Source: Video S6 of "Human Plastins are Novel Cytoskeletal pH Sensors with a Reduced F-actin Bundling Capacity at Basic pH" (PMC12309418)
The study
Plastins are proteins that cross-link actin filaments into bundles. The authors study plastin 2 (PLS2) and plastin 3 with purified proteins and in cultured cells, and test whether pH matters for what they do.

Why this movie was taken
It is the live-cell test of normal (wild-type) PLS2; companion movies show PLS2 variants. A Xenopus laevis XTC fibroblast expresses human PLS2 tagged with mEmerald (left panel, green) and beta-actin tagged with mCherry (middle panel, magenta). The right panel is the merge, where overlap looks whitish. The cell is filmed first in normal medium (label "Pre-clamp", intracellular pH about 7.4), then in nigericin buffers that set intracellular pH to the value in the label. The last label is pH 8.0; the text indicates an earlier clamp at pH 6.5. Methods give one image per minute, 10 min before clamping and about 25 min per clamp. The printed clock appears to restart at each step. Scale bar 20 µm.

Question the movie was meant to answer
Does the distribution of PLS2 or of actin in the cell change when intracellular pH is changed, and if so, where and how?

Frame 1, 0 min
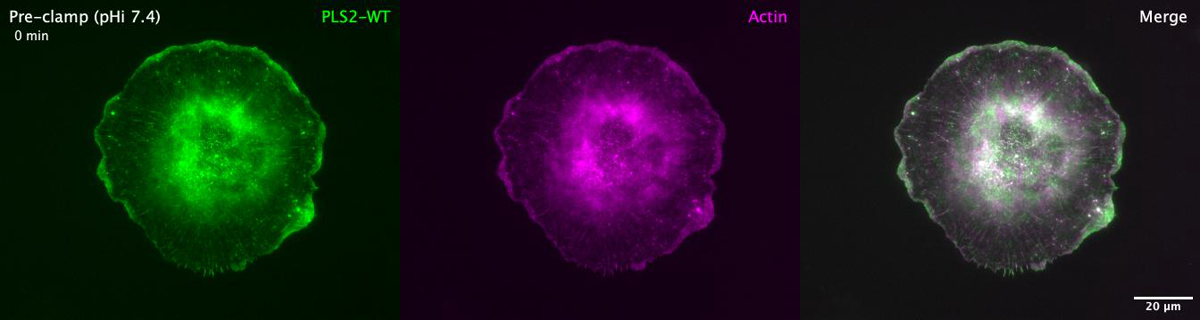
The fibroblast is spread flat into a disc and holds its edge out with a thin rim of actin, the lamellipodium. In such cells, filaments polymerise against the membrane, flow inward and are disassembled, returning subunits to the front. PLS2 carries two actin-binding domains and so can tie neighbouring filaments into tight bundles; its place in the cell reflects a balance between freely diffusing protein and protein held on actin. Nigericin exchanges potassium for protons, so with high-potassium buffers it will let the authors set cytoplasmic pH and ask whether that balance, or the actin network itself, shifts.

At resting pH of about 7.4, PLS2 already sits on the peripheral network: it lines much of the rim in an interrupted band, and is densest in a broad patch at one side that is probably a ruffle or active protrusion. Actin marks the same rim, but the merge is tilted toward PLS2 there, suggesting enrichment relative to total actin. Both proteins also mark fine radial bundles, short spikes along one margin and scattered puncta. The strong signal around the nucleus probably includes much soluble protein, since the cell is thickest there, so it cannot be read as binding. The rim is therefore the clearest place to watch for change.

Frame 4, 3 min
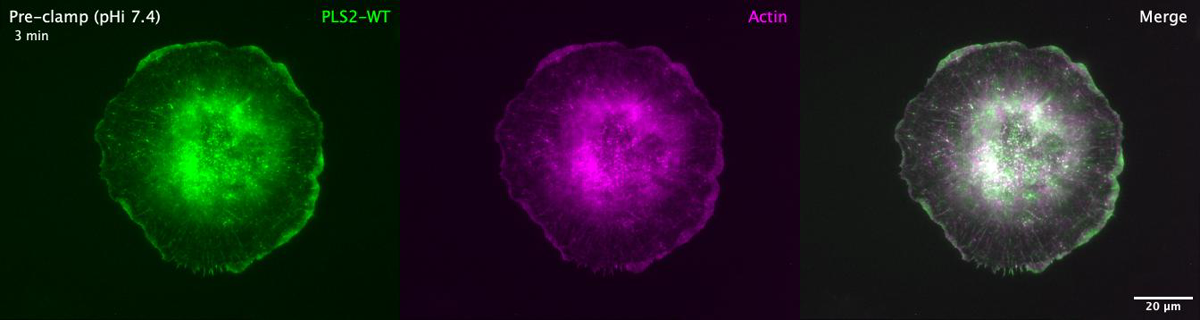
At resting pH the rim is already turning over, and PLS2 redistributes along with it. The broad patch at one side loses most of its bright puncta by 1 min and the rest by 2 min, and thins to a narrow marginal band by 3 min. Actin fades there too, so this is probably a ruffle or local protrusion disassembling and releasing its PLS2, which supports the earlier reading of the patch. On the opposite flank a PLS2-rich bulge also fades, while the segment beside it builds up with actin beneath it. The cell's outline barely moves, but losses outweigh gains: around the whole rim PLS2 falls by about a fifth and actin by a similar share.

PLS2 follows these actin changes within a minute or two, as expected from the seconds-scale exchange measured for this protein at focal adhesions (PMC2821400). Signal around the nucleus rises slightly in both channels, which could be a small focus change and is not evidence of recruitment. Minute-scale rim remodelling is therefore the baseline: a pH effect must be sustained and extend beyond single patches.

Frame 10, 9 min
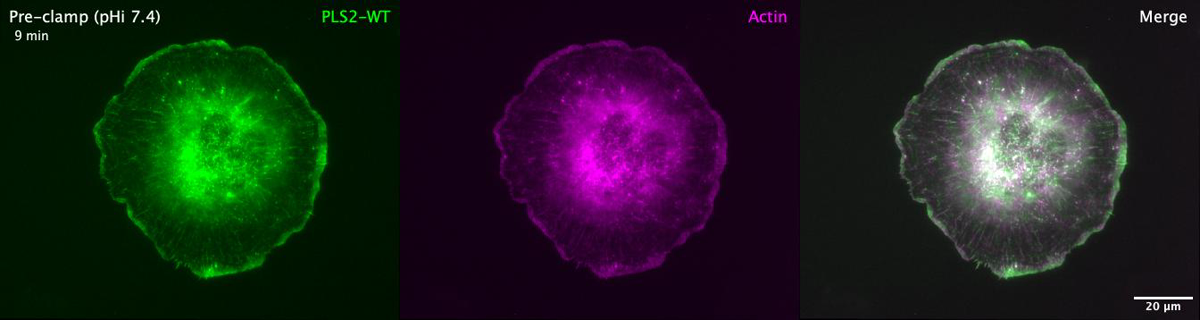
Still at resting pH, the fibroblast keeps rebuilding its rim piece by piece, and PLS2 goes where the edge is being renewed. Along the spiky margin, a PLS2-rich patch with puncta appears beside the spikes at 5 min, is compact at 6 min, then flattens into the edge. Meanwhile the spiky stretch next to it fills in, and by 9 min it forms a smooth protrusion with PLS2 concentrated at its tip. Lamellipodial actin probably grew between the spikes, with protrusive activity spreading sideways along the membrane.

On the neighbouring flank, the notch closes by about 6 min and the edge advances slightly, then a wider, more continuous PLS2 band builds up. Actin is present in both places, but the merge stays tilted toward PLS2, consistent with preferential binding to fresh, dense peripheral networks. Around the whole rim these gains return PLS2 and actin nearly to their starting levels, making good the early loss. The perinuclear pattern and radial bundles persist, so baseline remodelling is mainly local and peripheral.

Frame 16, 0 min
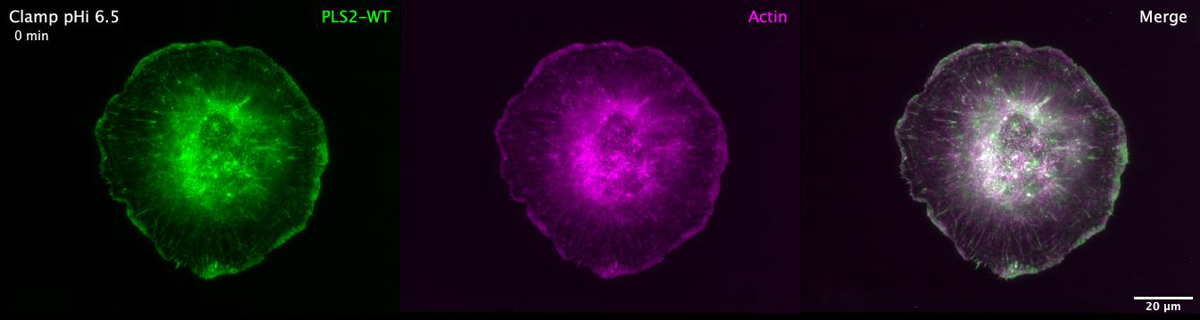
The fibroblast has entered the pH 6.5 buffer after an unrecorded gap, and its spread shape survives: the outline and main indentations have changed no more than in a single minute at rest, so the edge neither collapses nor surges forward. The rim keeps most of its PLS2 and all of its actin. The PLS2 band is slightly weaker relative to actin and more ragged in places, but much of its dimmer look comes from a lower display background. Inside, short radial bundles behind the edge and a spike beside the nucleus stand out more sharply in PLS2, and actin marks many of the same bundles. Coarser clumps appear around the nucleus in both channels, perhaps remodelled cortical actin.

Acidification may be strengthening PLS2 binding to bundles while lamellipodial assembly at the edge slows. This is one time point, the length of the exchange is not shown and the display levels differ between steps, so it is not yet evidence of altered affinity.

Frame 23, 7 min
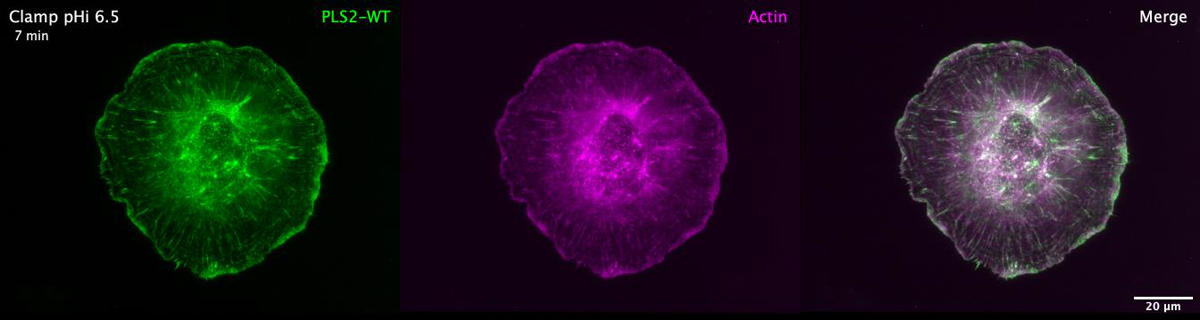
At pH 6.5, PLS2 is probably moving from its soluble pool onto actin structures. The diffuse PLS2 haze beside the nucleus falls steadily, by about 15% over 7 min, while radial bundles, the spike by the nucleus and a fan of fibres on its other side stand out more sharply. Actin sharpens on the same bundles, but less: PLS2 contrast there rises by about 40% and actin contrast by about 25%. PLS2 is therefore gaining on the bundles faster than their actin is, which favours tighter binding in acid; cell thinning or a focus change could also lower the haze.

Around the rim both proteins brighten together by about 15%, so the PLS2 gain there needs no change in affinity. The edge also goes quiet at once: its outline and PLS2 segments stay almost fixed, whereas at resting pH patches came and went within minutes. Slower filament turnover could explain this, and cofilin, which severs filaments, is known to be less active in acid (PMC3865727), but the high-potassium nigericin buffer could itself quiet protrusion.

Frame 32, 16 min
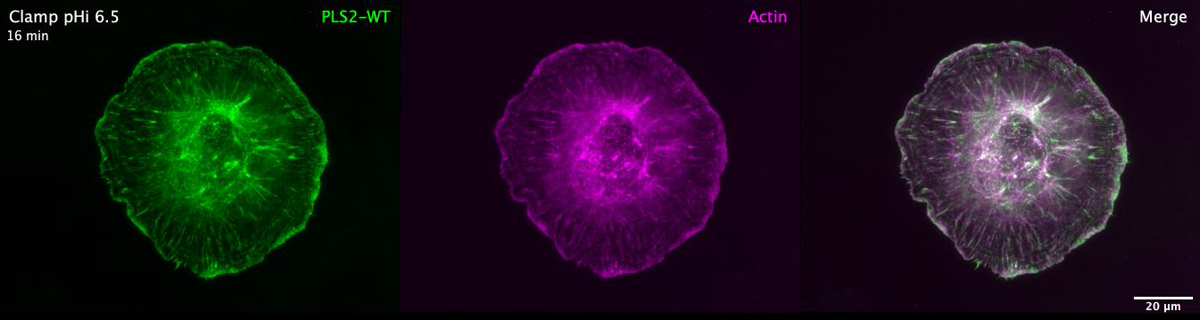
At pH 6.5 the actin structures have stopped moving, with PLS2 still attached to them, but they are still gaining material. From 7 to 16 min the outline, the notches, the spikes and the individual PLS2-rich rim segments hold their places, whereas at resting pH such segments formed and dispersed within minutes. Within those fixed positions actin keeps building up, by about 8% at the rim and nearly a fifth in bundle contrast, so assembly has not stopped. Slower disassembly, or slow addition to existing structures, fits better than a fully frozen network. Stable positions do not show that PLS2 itself is immobile, since molecules could still exchange on a fixed scaffold.

PLS2 gains more slowly now, by about 4% at the rim and 10% on the bundles, as its haze around the nucleus declines only a little further. The radial bundles, the fibre fan and a curved strand bordering the nearby dim area become clearer in both channels. PLS2 binding is therefore approaching its limit, either because the soluble pool is running down or because the new equilibrium is nearly reached.

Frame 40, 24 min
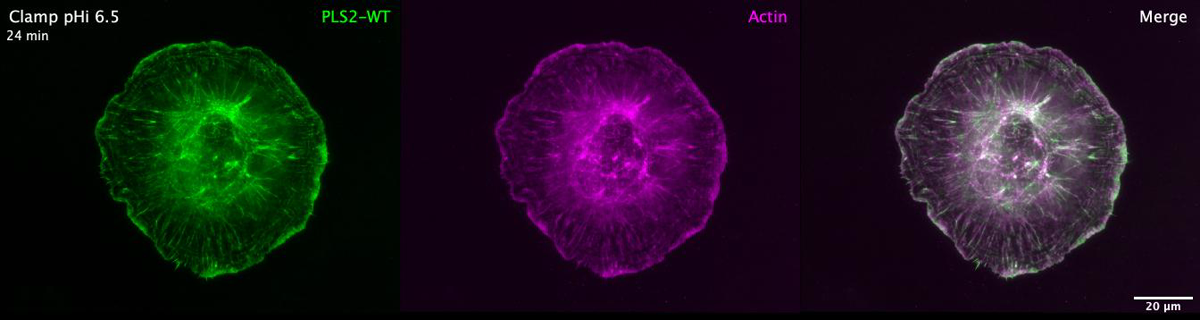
The fibroblast ends its roughly 25 minutes at pH 6.5 with its peripheral actin fixed in place and still slowly thickening, while PLS2 has stopped gaining on it. From 16 to 24 min the outline, notches, spikes and PLS2-rich rim segments stay put, and the radial bundles and fibre fan keep their positions. Actin rises by a further 7% at the rim and about 11% in bundle contrast, but PLS2 stays level on both, so the amount of PLS2 per actin slips slightly from its peak. PLS2 supply or binding has probably reached a limit while filaments go on accumulating; mEmerald bleaching could add to the drop.

Because the cell neither retracts nor rounds up, general collapse is an unlikely cause of the quiet edge, though an effect of the nigericin buffer itself is not excluded. Near the nucleus, rounded actin outlines become somewhat clearer on one side, with a fainter PLS2 counterpart. These may be cortical actin around swollen vesicles or a rearranged perinuclear mesh; a slight focus change could also reveal them. Raising the pH will test how far this state depends on acid.

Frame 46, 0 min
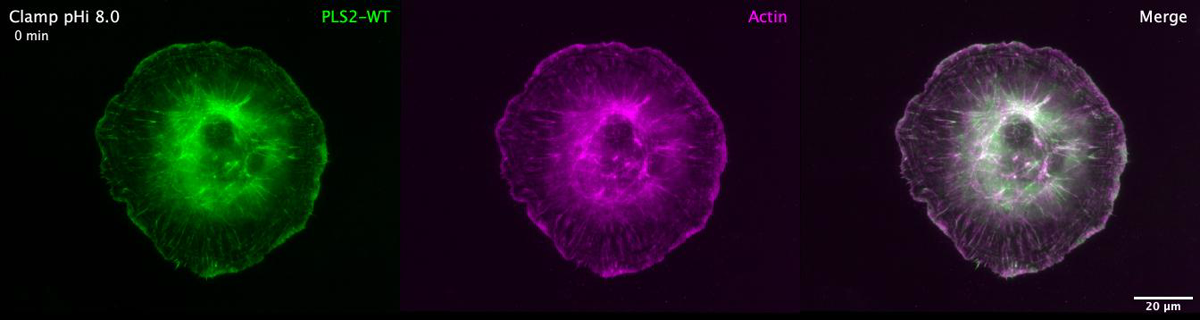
Raising the pH to 8.0 appears to release PLS2 from actin into the cytosol, while most of the actin scaffold barely changes. Across an unrecorded gap the haze around the nucleus rises by about a fifth in the PLS2 channel, and two rounded areas (probably the nucleus or large vesicles) stand out as dark gaps, as expected if soluble protein is excluded from them. The PLS2 rim loses nearly 30% of its signal, including its thick flank segment, and the radial bundles lose about a third of their PLS2 contrast. Actin keeps the same outline, rim and bundles, so the merge tilts toward actin at the edge and toward PLS2 in the centre. The exception is the field of fine puncta over the cell centre, which thins in both channels, so those small actin structures are probably disassembling.

Loss of binding sites is therefore an unlikely cause at the rim and bundles; weaker PLS2 affinity in alkali fits better. The haze's return also argues against bleaching as the main reason it fell at pH 6.5. mEmerald brightens somewhat as pH rises, which could inflate the haze but would not dim the rim. PLS2 still marks the spike and fibre fan, so release is partial at this first time point.

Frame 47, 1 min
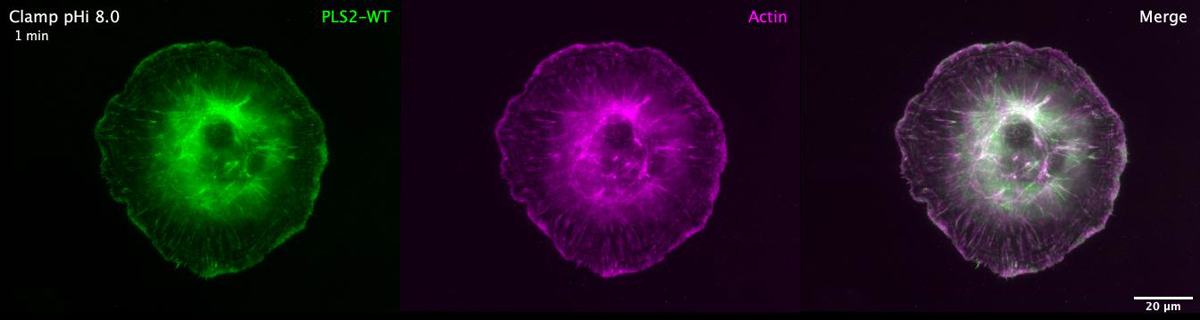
PLS2 keeps leaving actin during this minute at pH 8.0, a smaller step in the same direction as the switch. PLS2 contrast on the radial bundles drops by a further 9% and the rim signal by about 5%, while actin on the same structures falls by only 1 or 2%. The haze around the nucleus holds almost level, so most of its rise was already present in the first pH 8.0 frame, although the time between buffer exchange and that frame is not shown. The bundles have clearly not finished losing PLS2.

Actin keeps its outline, rim and radial bundles, and the edge has not visibly resumed the patchy remodelling seen at resting pH. PLS2 binding thus responds before the main actin scaffold does. The spike by the nucleus, the fibre fan and the strand beside the smaller dark area still carry PLS2, so a bound fraction persists on these bundles.

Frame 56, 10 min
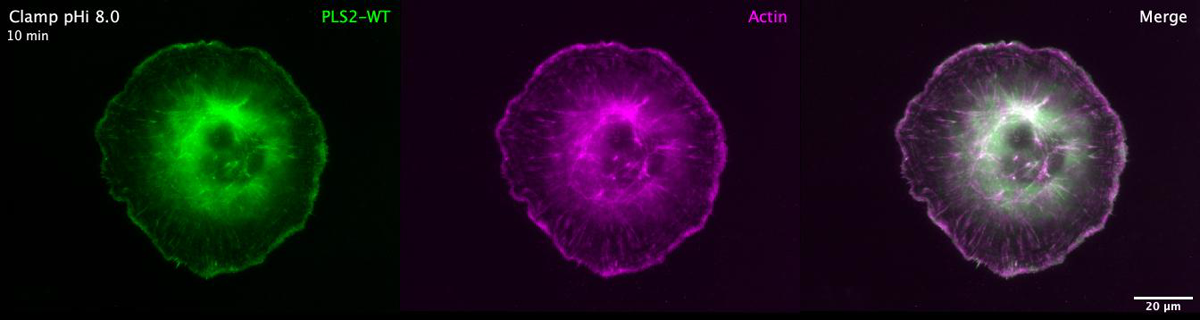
Over these nine minutes at pH 8.0, the fibroblast adds actin at its edge, but PLS2 does not regain its earlier enrichment there. The actin rim brightens by about 16%, widens and becomes more continuous around most of the cell while the outline barely moves. This continues, at a faster pace, the slow rim gain already under way in acid. Lamellipodial assembly balanced by inward flow could explain it; cofilin is known to be more active in alkali (PMC3865727), and faster turnover would supply subunits. PLS2 recovers by only about 8% from its minimum, as a thin, smoother band, and the merged rim stays tilted toward actin, the opposite of resting pH. More actin without matching PLS2 strengthens the case for weakened binding over loss of sites.

Inside, radial bundles and the strand beside the smaller dark area go on losing PLS2, about a quarter on the bundles, while actin on them stays nearly as sharp, so a focus change is an unlikely cause. The fine puncta over the cell centre become sparse in both channels. PLS2 exchanges within seconds on actin in other cells (PMC2821400), so this slow decline more likely follows gradual changes in pH or in the bundles than slow unbinding of single molecules. The spike by the nucleus keeps much of its PLS2.

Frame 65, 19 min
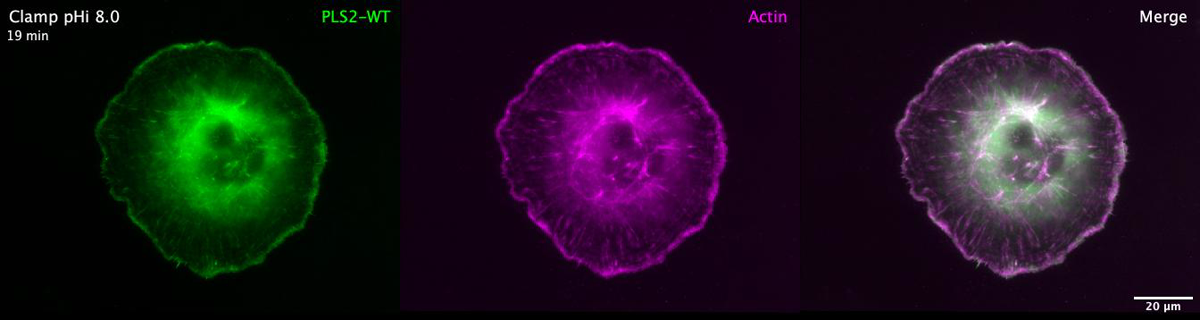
At pH 8.0 the PLS2 haze has settled, but the fibroblast's edge and inner bundles are still changing, in opposite directions. From 10 to 19 min the actin rim gains a further 8% in brightness, more slowly than before, and stays thick and continuous. PLS2 follows it as the same thin band with only a slight rise, so the amount of PLS2 per actin at the edge goes on falling. The outline stays almost fixed, so rim actin is added without net protrusion; inward flow or slower loss could account for that. Patchy resting-type remodelling has not returned.

Inside, PLS2 on the fibre fan and on the strand beside the smaller dark area falls by a further fifth to a quarter, while actin marks them as strongly as before. This is selective release from bundles that remain in place. General mEmerald bleaching is an unlikely cause, since the haze holds within 1 to 2%. PLS2 on the spike by the nucleus falls far less, so weakened binding does not mean complete detachment.

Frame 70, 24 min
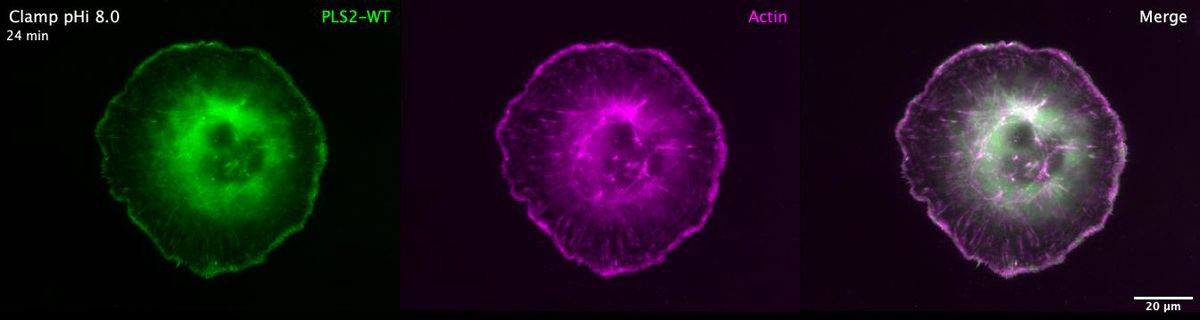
The fibroblast ends the pH 8.0 clamp with PLS2 close to a new balance, while actin is still slowly accumulating at the edge. From 19 to 24 min the actin rim brightens by another 5 to 6%, and PLS2 there rises only slightly, as a thin band. Average PLS2 contrast on the radial bundles has stopped falling and the haze is level, but the fibre fan and the strand beside the smaller dark area still lose about 15% of theirs. The spike by the nucleus keeps most of its PLS2, so the exchange between bound and soluble protein is nearly, but not fully, settled.

Across the movie, PLS2 is more actin-associated at pH 6.5 and more diffuse at pH 8.0 on a largely preserved set of rim and bundles, which fits pH-sensitive binding, though one cell without a return to acid cannot show reversibility. The outline stays as fixed in alkali as it was in acid, which points to the high-potassium nigericin buffer, or to elapsed time, more than to acid as the cause of the quiet edge.

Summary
The fibroblast supports its spread edge with a lamellipodial actin network and radial bundles, and PLS2 partitions between these structures and a soluble pool. At resting pH (0–9 min), PLS2-rich rim patches form and disperse within minutes as local protrusions remodel. At pH 6.5, the edge stops moving from the first recorded minutes. Over the first 7 min the PLS2 haze around the nucleus falls by about 15%, while PLS2 rises on the radial bundles faster than actin does, so it probably moves from the soluble pool onto actin. PLS2 then levels off while actin keeps accumulating on the same fixed rim and bundles. At pH 8.0, the haze returns by the first frame, the rim has lost nearly 30% of its PLS2 and the bundles about a third of their PLS2 contrast. The bundles go on losing PLS2 for most of the next 19 min although their actin persists. Fine puncta over the cell centre disappear largely in both channels. The actin rim brightens throughout the 24 min at pH 8.0 without regaining its resting PLS2 enrichment. Actin supplies the scaffold, and pH appears to set how much PLS2 occupies it; PLS2 shows the quick response and actin a slower, continuing gain.

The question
Yes for PLS2, and the movie answers this fairly clearly for one cell. PLS2 per actin on the radial bundles is about 0.7 at resting pH, about 1.0 at pH 6.5 (7–16 min) and 0.3 at the end of pH 8.0 (relative units, taking the display gain as constant). At the rim it falls from about 1.2 at rest and 1.1 to 1.2 in acid to 0.6 in alkali. Actin's overall layout changes little and its rim strengthens in both clamps, so loss of binding sites is unlikely; the central puncta are the exception. Weaker PLS2 binding in alkali fits best. The companion cells support this: the S5D variant also leaves the rim at pH 8.0, whereas S5D/H207K stays on rim and bundles there, so a general effect of focus, bleaching or mEmerald's pH sensitivity is an unlikely cause. The movie cannot measure affinity or show reversal by a return to acid. The pH 6.5 gain is less certain than the pH 8.0 release, because actin rises on the same structures.

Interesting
1. The actin rim gains signal in both clamps while the outline stays put, by about 30% over 24 min at pH 6.5 and again at pH 8.0. In acid, slower disassembly could explain it; in alkali, faster assembly balanced by retrograde flow, perhaps through cofilin, is possible. The gain is clear, the mechanism uncertain, and the S5D companion cell shows no comparable gain at pH 8.0. Actin speckle tracking, with and without PLS2 or with cofilin inhibited, would test it.

2. PLS2 stays on the spike by the nucleus at pH 8.0, keeping roughly 80% of its contrast, while the fibre fan and the strand beside the smaller dark area lose about 70%. The strand shows stronger actin contrast than the spike, so simply holding more filaments is a poor explanation. Tighter packing or a different filament arrangement may retain PLS2, or the spike may be a thicker ridge holding soluble protein. Retention is clear, its cause a guess. Photobleaching recovery on the spike and strand, normalised to actin, would distinguish exchange rates.

3. The edge stops its patchy remodelling under both clamps, with minute-to-minute change at the rim falling about sixfold. Cells expressing the three PLS2 variants also become quieter in both clamps, including H207Y, which leaves the rim poorly labelled, so PLS2 binding is unlikely to be the cause. High potassium, nigericin or elapsed imaging time may quiet protrusion independently of pH. A pH 7.4 clamp, a buffer control without nigericin and a reversed pH order would test this.

